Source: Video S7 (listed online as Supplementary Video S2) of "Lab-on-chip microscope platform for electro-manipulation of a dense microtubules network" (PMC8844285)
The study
The authors build a chip that fits on a TIRF microscope and delivers microsecond electric pulses across a 60 µm gap between gold electrodes, then film microtubules in vitro. There are no cells: the microtubules are polymerised from pig brain tubulin, stabilised with GMPCPP and held on the coverslip by anti-beta-tubulin antibodies.

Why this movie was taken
It is a companion to the main experiments, whose buffer contains the crowding agent methyl cellulose; here that agent is left out. Red is HiLyte 640-labelled tubulin, so red lines are microtubules; TIRF lights only a thin layer next to the coverslip. Single panel, no printed clock or scale bar. The paper's general imaging rate is 2.47 frames per second. Its main experiments use 100 pulses of 5 µs at 10 Hz; the voltage, pulse timing and electrode positions for this movie are not given. The electrodes are on the opposite glass and are not labelled in the frames.

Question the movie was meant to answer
What happens to antibody-bound microtubules at the coverslip when pulses are applied without the crowding agent?

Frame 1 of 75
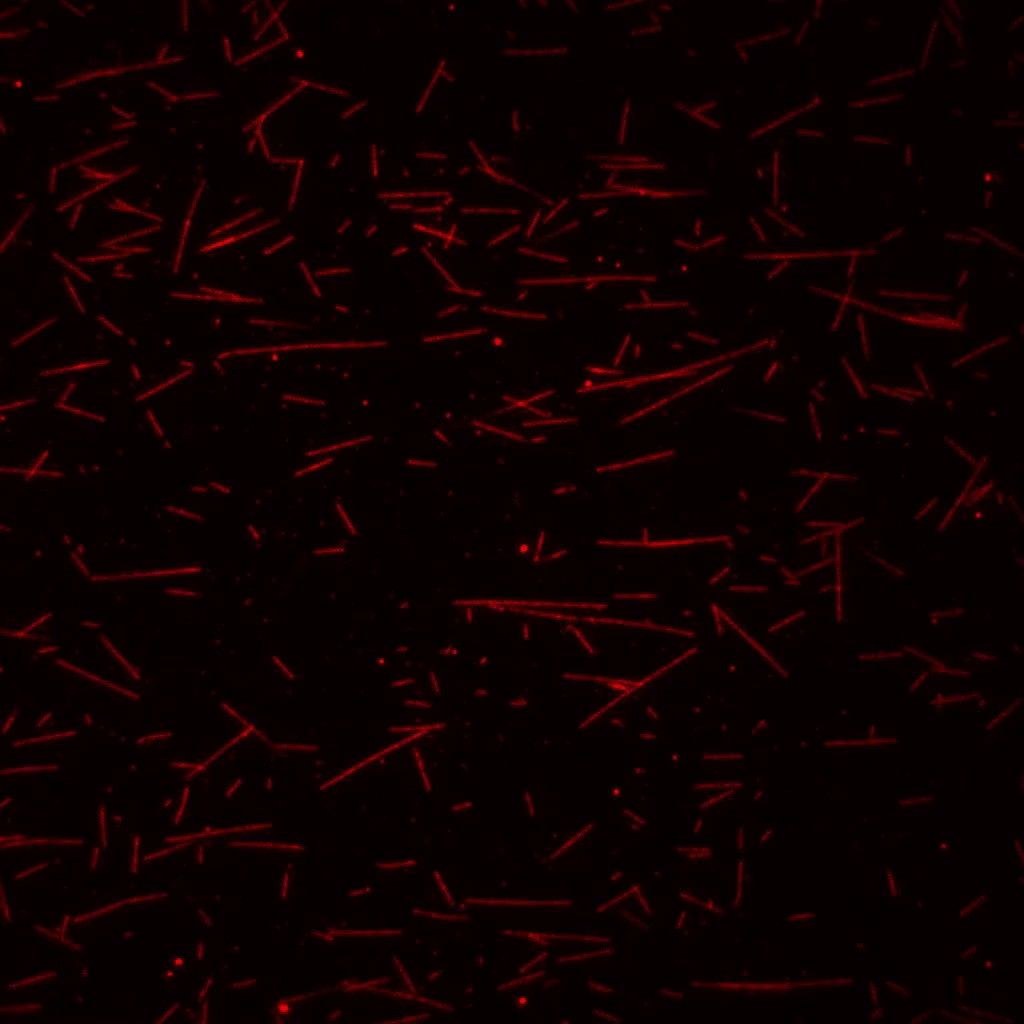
The microtubules here are hollow tubes of αβ-tubulin dimers, working outside any cell. Microtubules normally grow and shrink as GTP-tubulin adds at the ends and its GTP is then hydrolysed. GMPCPP, which hydrolyses very slowly, keeps the lattice in a GTP-like state that resists disassembly, so these filaments should neither grow nor shorten appreciably on their own. Antibodies against β-tubulin tether them to the glass. Methyl cellulose would also crowd filaments toward the surface and favour bundling, so without it the antibodies are the main hold. Tubulin carries strong negative charge, especially on its C-terminal tails, and a large dipole, so a pulse could pull filaments off their tethers, turn them, or loosen dimer contacts in the wall.

The microtubules now look intact and well attached: they are mostly straight, of many lengths, and continuously lit along their shafts, as expected of stiff polymers lying flat within the thin TIRF layer. Many long ones share a similar orientation, probably set by flow during loading. Crossings and sharp elbows are probably overlapping or touching filaments, though some elbows could be breaks. The compact spots are probably tubulin aggregates or very short fragments. One frame cannot reveal a pulse effect; it gives the baseline for judging detachment, breakage or shortening.

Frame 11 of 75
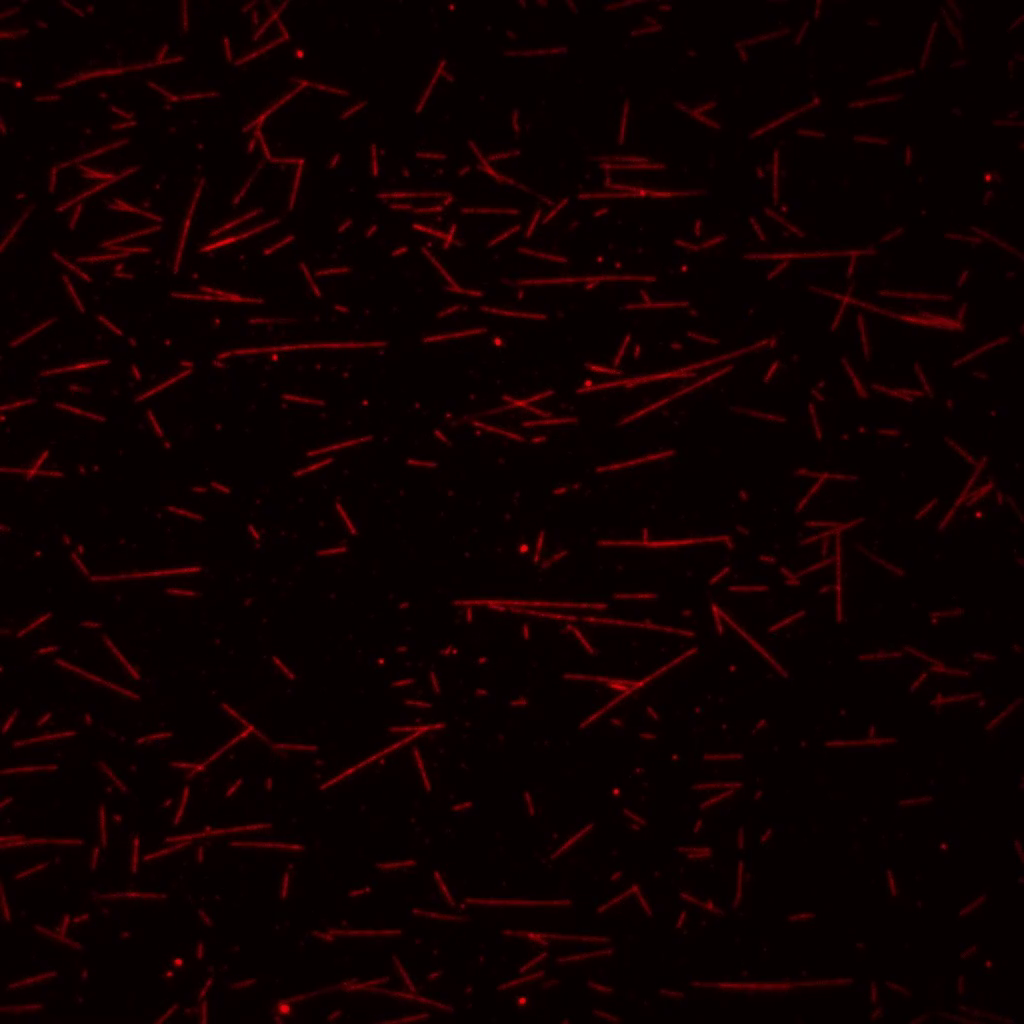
The antibodies are holding most microtubules in place, while a few incompletely tethered ones move by their free ends. Nearly all the long filaments keep their position, length and brightness, so I see no general detachment, shortening or wall loss over about 4 s (if the paper's usual rate applies).

The exceptions suggest uneven tethering. Beneath the angular chain of filaments near the top, a thin segment comes and goes while its lower left end stays lit as a spot, as expected if a loose arm swings in and out of the thin TIRF layer about one anchored end. Near the lower left, a gently bent microtubule now lies straight, its left part having swung while its right end stayed put. At the left, a short arm swings away from its elbow about its other end and stays faintly visible, so that elbow was two touching filaments rather than a single broken one. Capture happens too: a short tilted microtubule, briefly glimpsed at a steeper angle, lies lit by the end on glass at the lower left that was empty at the start.

Thermal motion probably suffices: without methyl cellulose, little besides antibodies presses free ends to the glass. The scattered movements share no direction, so they don't point to a field effect.

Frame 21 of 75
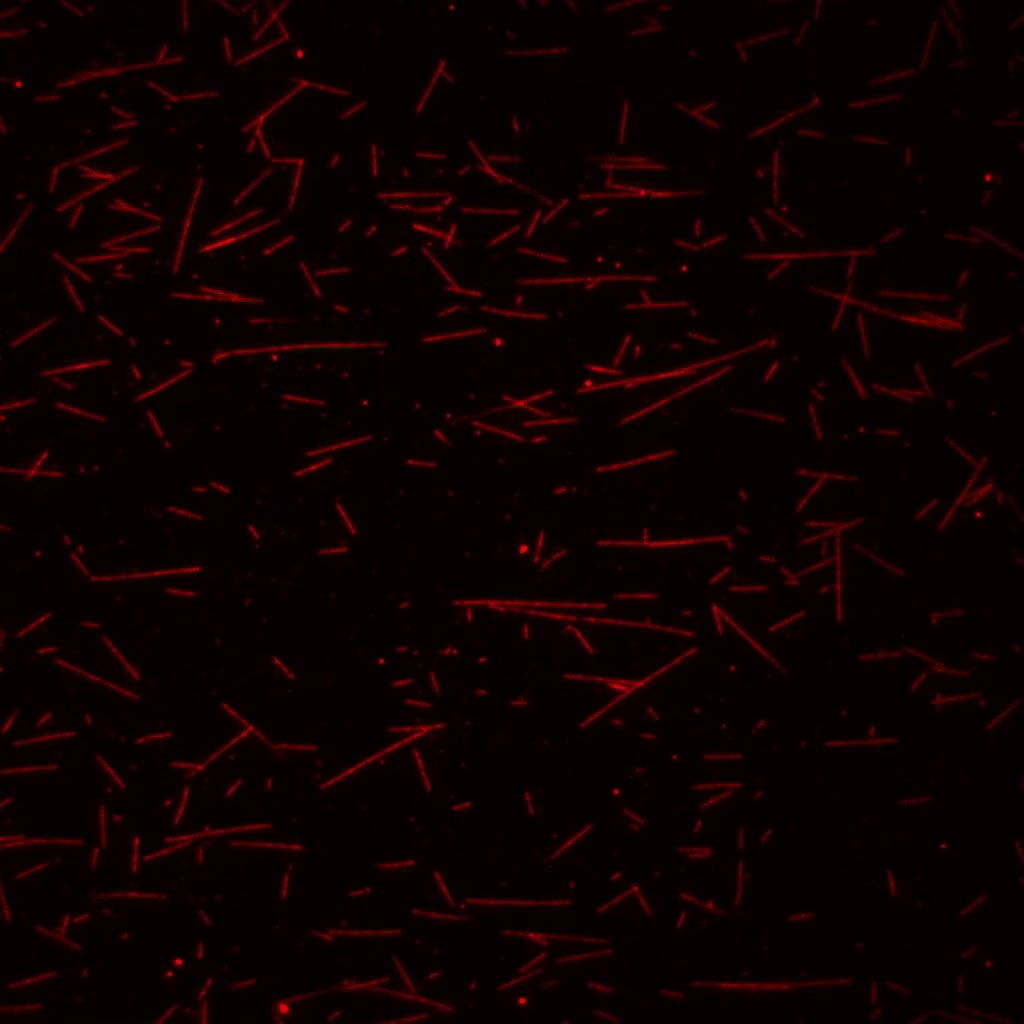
The antibodies still hold nearly the whole population, and the loosely held microtubules keep moving about their remaining tethers. The clearest case is the thin segment beneath the angular chain near the top: it fades soon after the last note, stays missing for several frames, then returns at nearly the same length and place, slightly shifted. A filament that had detached would probably drift away, and a depolymerised one could hardly regrow so fast, so the arm most likely pivots on a tether and tilts out of the thin TIRF layer.

A short filament in the upper centre has also turned slightly to lie flatter, and the faint end of one lying just above a long microtubule flickers in brightness, as partly free ends would.

These motions remain local and share no direction, so thermal bending and pivoting explain them. After roughly 8 s at the usual rate, I see no collective turning, shortening or release; either no pulses have been given yet or they have had no visible effect.

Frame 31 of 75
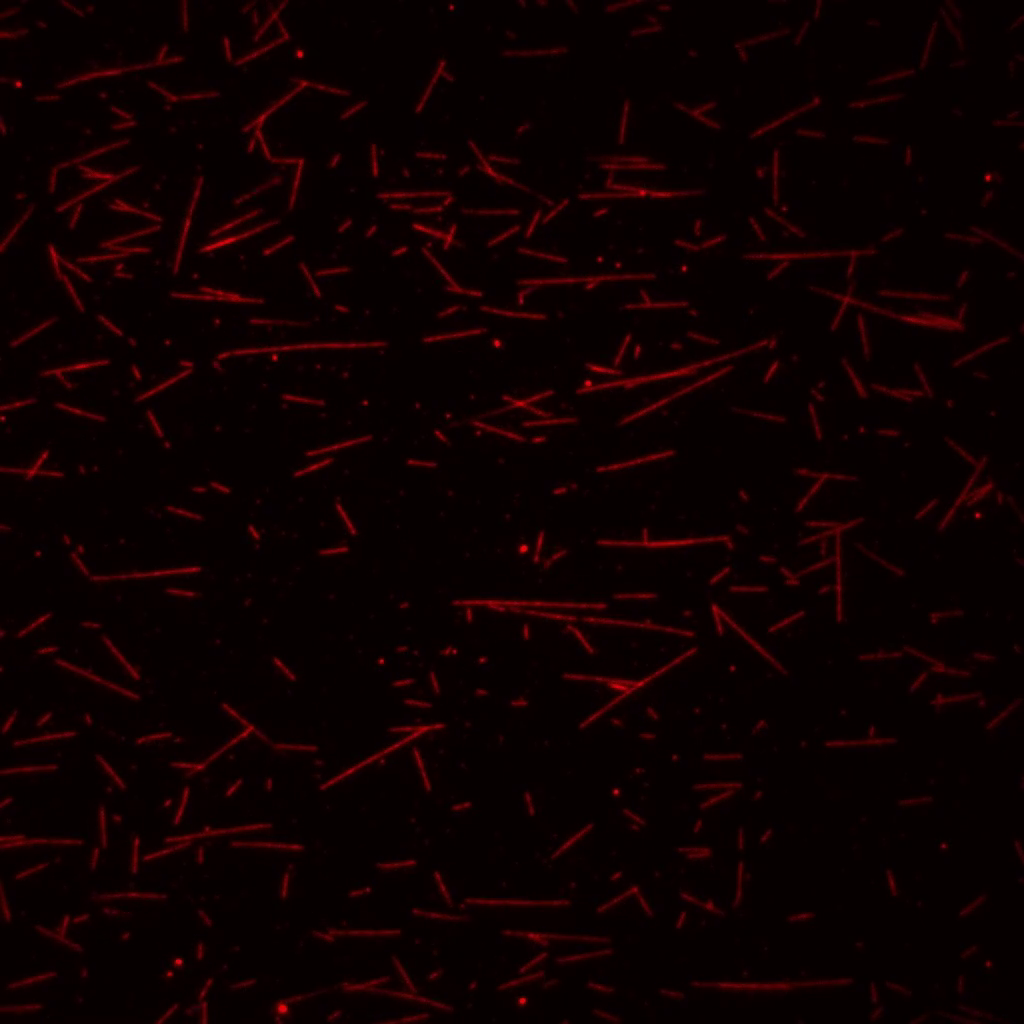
The antibodies still hold nearly all the microtubules, and the loosely tethered parts continue to explore the space around their anchors. The segment beneath the angular chain near the top supports the pivot idea: its lower left end stays put while its other end swings down until the arm lies flat, then partly back, dimming on the way, as if the arm briefly lifts within the thin TIRF layer.

At the left, a short steep stretch appears within one frame soon after the last note and stays lit, bridging two short filaments in a sharp elbow. It sits slightly to one side of the lower filament, so it is probably a separate short microtubule landing and being caught by antibodies, though a raised arm settling is possible. Growth fits poorly, because the whole stretch appears at once. The left tip of the long, gently curved microtubule changes shape and brightness, while the rest of its shaft holds.

With no shared direction, general shortening or release, thermal motion still suffices, and I see no sign of a pulse response.

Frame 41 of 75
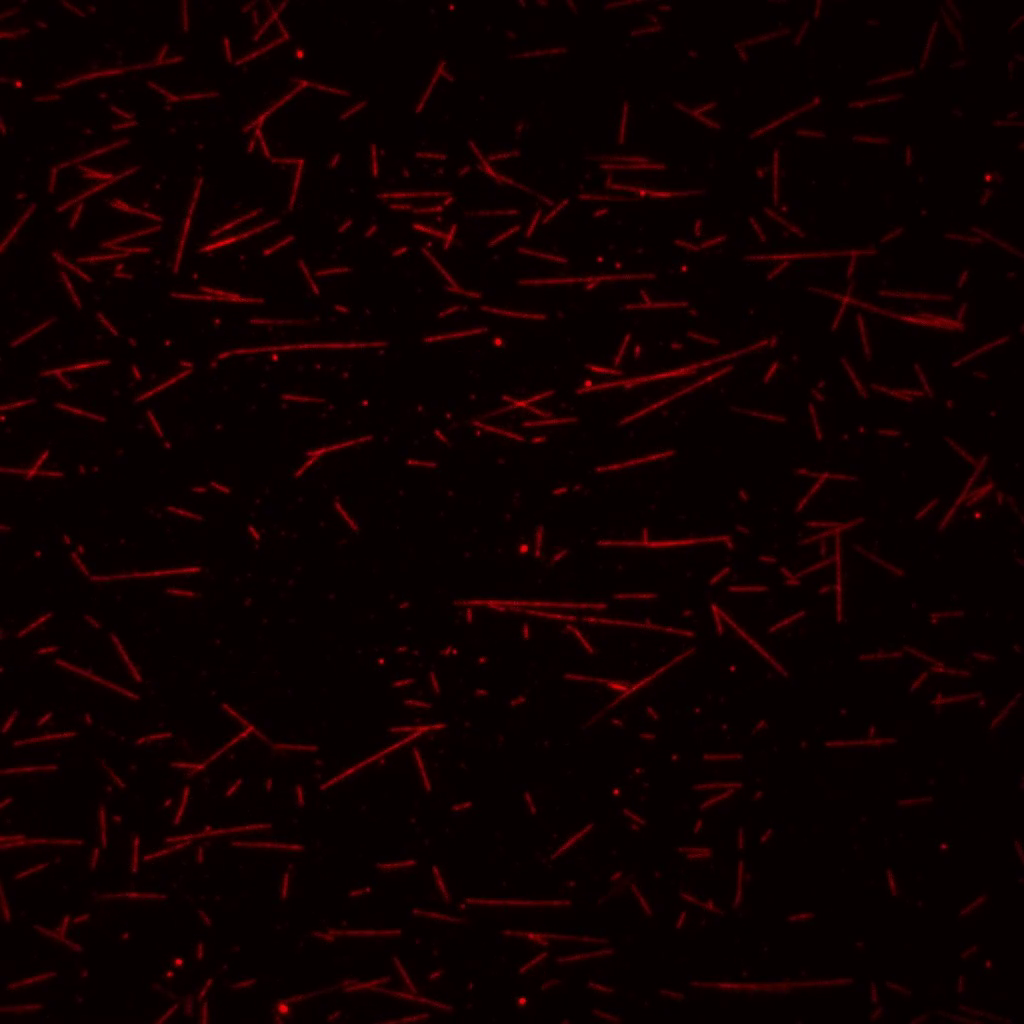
The tethers now fail or slip in several places at nearly the same time, the first response that thermal motion alone explains poorly. Through most of the interval the population stays as quiet as before. Then, within the last two frames (under 1 s at the usual rate), two short microtubules left of centre disappear whole, and another swings steeper about its lower left end until its free end meets the longer filament above. With few antibody bonds each, short filaments should be the easiest to release. Sudden, complete loss favours detachment or lifting out of the thin TIRF layer over gradual end-shortening.

By the end, the lower end of a long diagonal microtubule below centre has faded, as if raised, and one arm of a bent pair near the bottom has blurred away. The short steep microtubule that landed at the left lifts again, lower end first, so its hold was temporary. Several steep filaments also shift slightly lengthwise, nearly all toward the side of the field where the angular chain lies, which random motion would not favour.

The abrupt start makes the pulses a likely trigger: the authors' supplement describes this movie as showing detachment under pulsed fields, and the filaments in their Supplementary Video S1 also become restless at this same frame. Most filaments stay attached and intact.

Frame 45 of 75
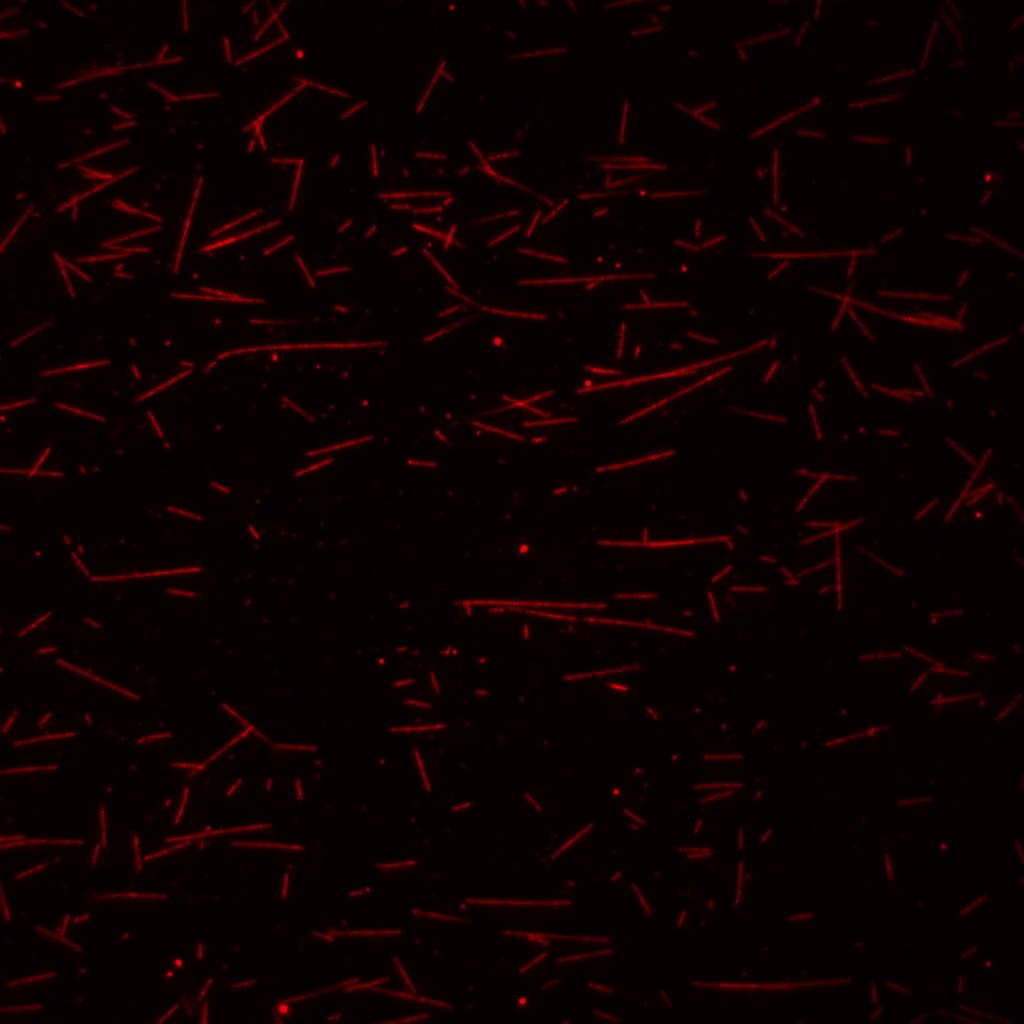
The tethers now release whole microtubules in quick succession, including long ones, within about 1.6 s at the usual rate, and the loosened ones are being pushed or pulled one way. Steep filaments all over the field slide along their own length toward the side where the angular chain lies; a short one at lower right moves about half its length before the interval ends. Flat filaments hardly shift, so the force acts across the majority orientation. The long flat-lying one at lower right starts to turn about its left end, its free end leading to that same side, although a short one left of centre dips the other way.

The diagonal microtubule whose lower end had faded is gone, so it was probably peeling from the glass. Another long one to its left dims along most of its length over two frames, then vanishes; a third, to its right, goes almost within one frame. Fading without visible end-shortening suggests lifting out of the thin TIRF layer, rather than tubulin leaving the tips.

In the angular chain, the tilted link slides up along itself and parts from the horizontal link, which stays put, so that joint was a contact.

Losses cluster left of and below centre, perhaps where antibodies are sparser. Electrophoresis toward the anode could drive the slide, since microtubules carry net negative charge (PMC7075204, PMC11687780), but fluid flow set off by pulses could too. Most survivors keep their length, which argues against general lattice breakdown.

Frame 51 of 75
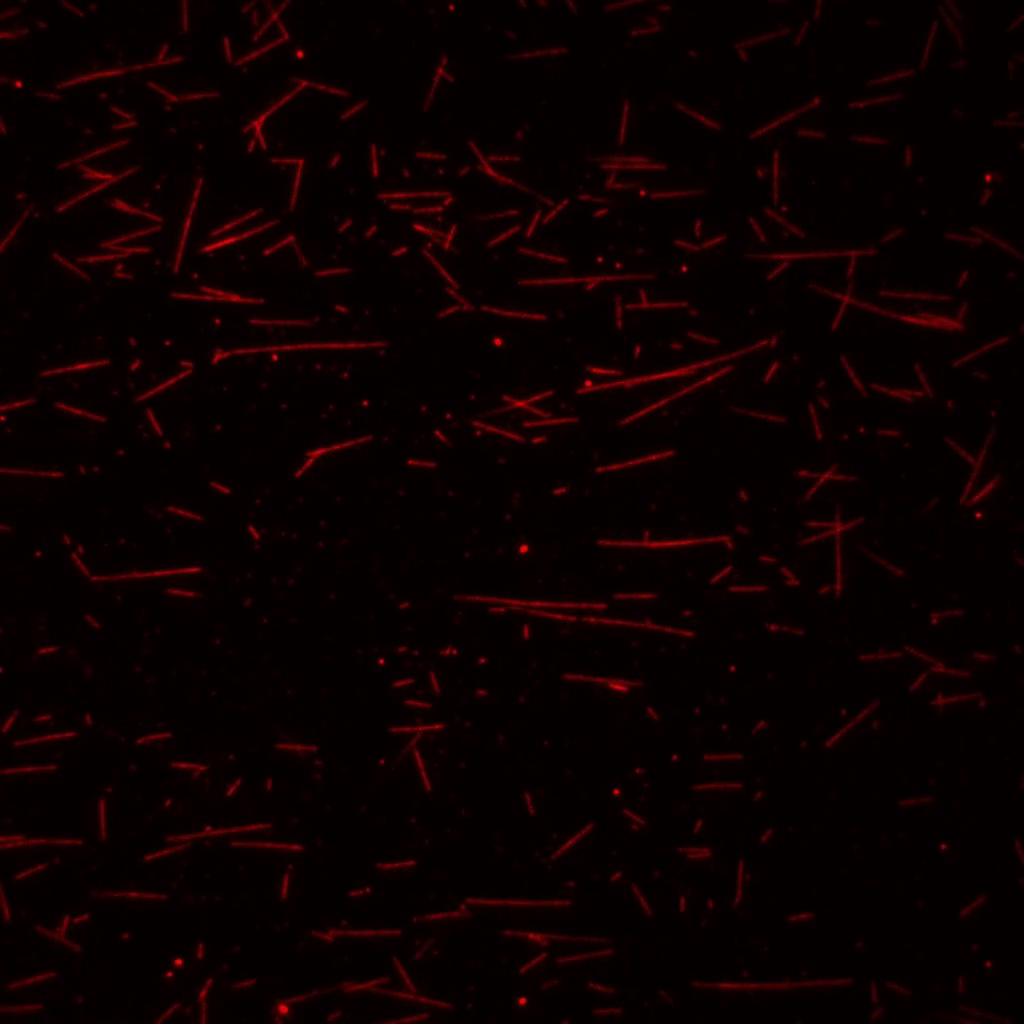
The antibody hold keeps failing filament by filament, and most sites emptied earlier stay empty, so these are lasting releases rather than brief tilts. Left of and below centre, a branched group shows the sequence: its thin arm dims, the long diagonal microtubule swings steeper at nearly full length, vanishes in the next frame, and then the thin arm goes. The diagonal probably lost one anchor, pivoted on those left, then came free. A long neighbour further left turns slightly steeper and dims, leaves a faint smear in the next frame, then is gone, with no gradual shortening, so detachment fits better than end disassembly.

The one-way slide continues: nearly every steep filament that shifts moves toward the angular chain's side. One at upper left slides lengthwise until its tip meets a tilted neighbour, keeps that contact, then fades from its lower end. Bonds to the antibodies must be giving way and perhaps re-forming for a filament to creep while staying lit.

Two partly anchored microtubules turn about their left ends. Toward the right edge, the free end swings to that same side, like a flag held at one end; right of centre below, the free end dips the other way, so thermal swings still compete with the pull. Losses now reach the upper field too, but most filaments there remain.

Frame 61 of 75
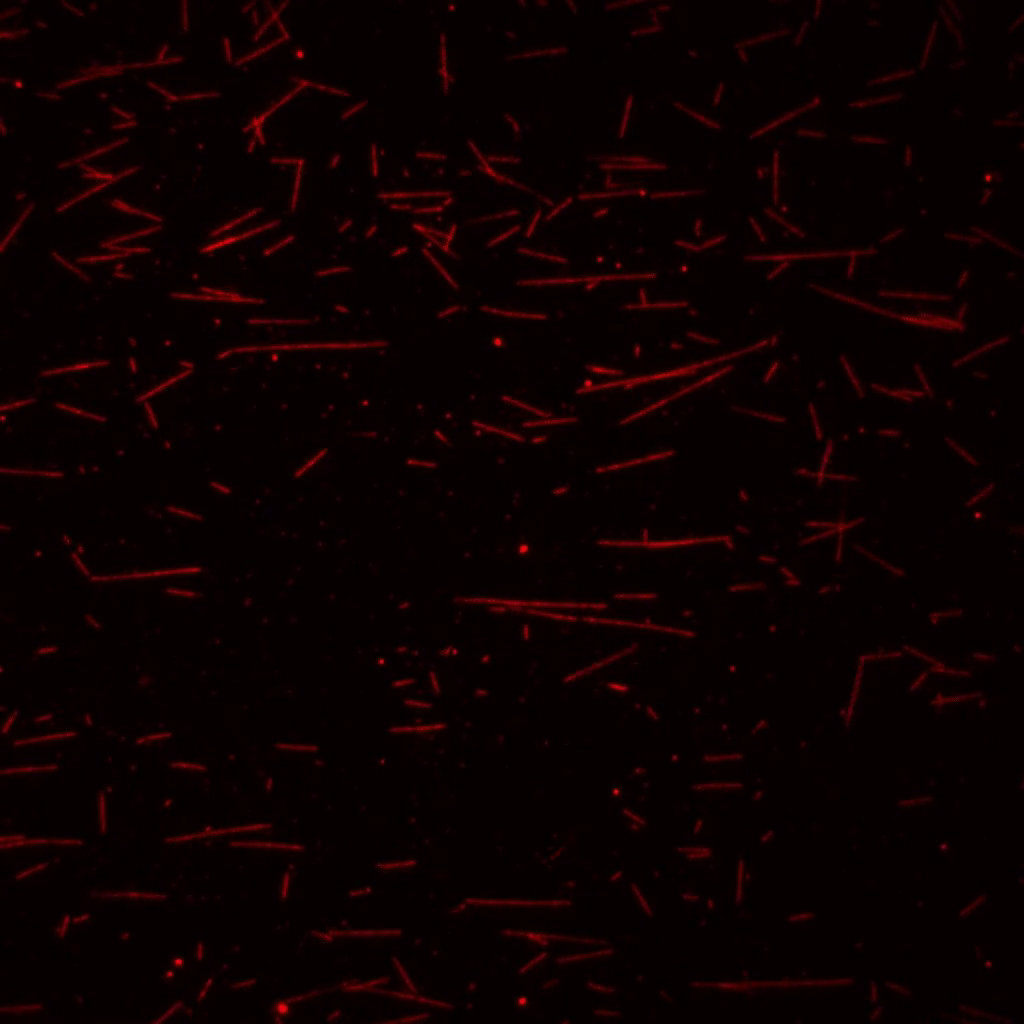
Partly held microtubules now swing steep, across the majority orientation, and slide lengthwise toward the angular chain's side before some let go. The long steep one at upper left comes upright while creeping that way, then is gone; one below centre turns upright from the opposite tilt, slides through a short flat filament and vanishes too. A tilted filament near the top lifts its lower arm, comes upright and creeps likewise. The filament right of centre below now turns about its left end with its free end toward the same side. Another toward the right edge first pivots on its lower end, then the whole filament moves over until it meets a short neighbour in an elbow, so its anchor gave way and it was caught again.

A steady one-way pull explains both the turning and the sliding: a filament held near one end trails like a flag, and one already steep creeps along its own axis. Electrophoresis or pulse-driven flow could supply the pull; tubulin's dipole could help align filaments but would not by itself carry them one way in a uniform field. Which applies is unknown without the electrode positions.

Release continues, including one arm of the bent pair left of centre, and a tilted microtubule in the lower centre dims as its upper end lifts. Most flat-lying long microtubules keep their length, so tether failure still fits better than lattice breakdown.

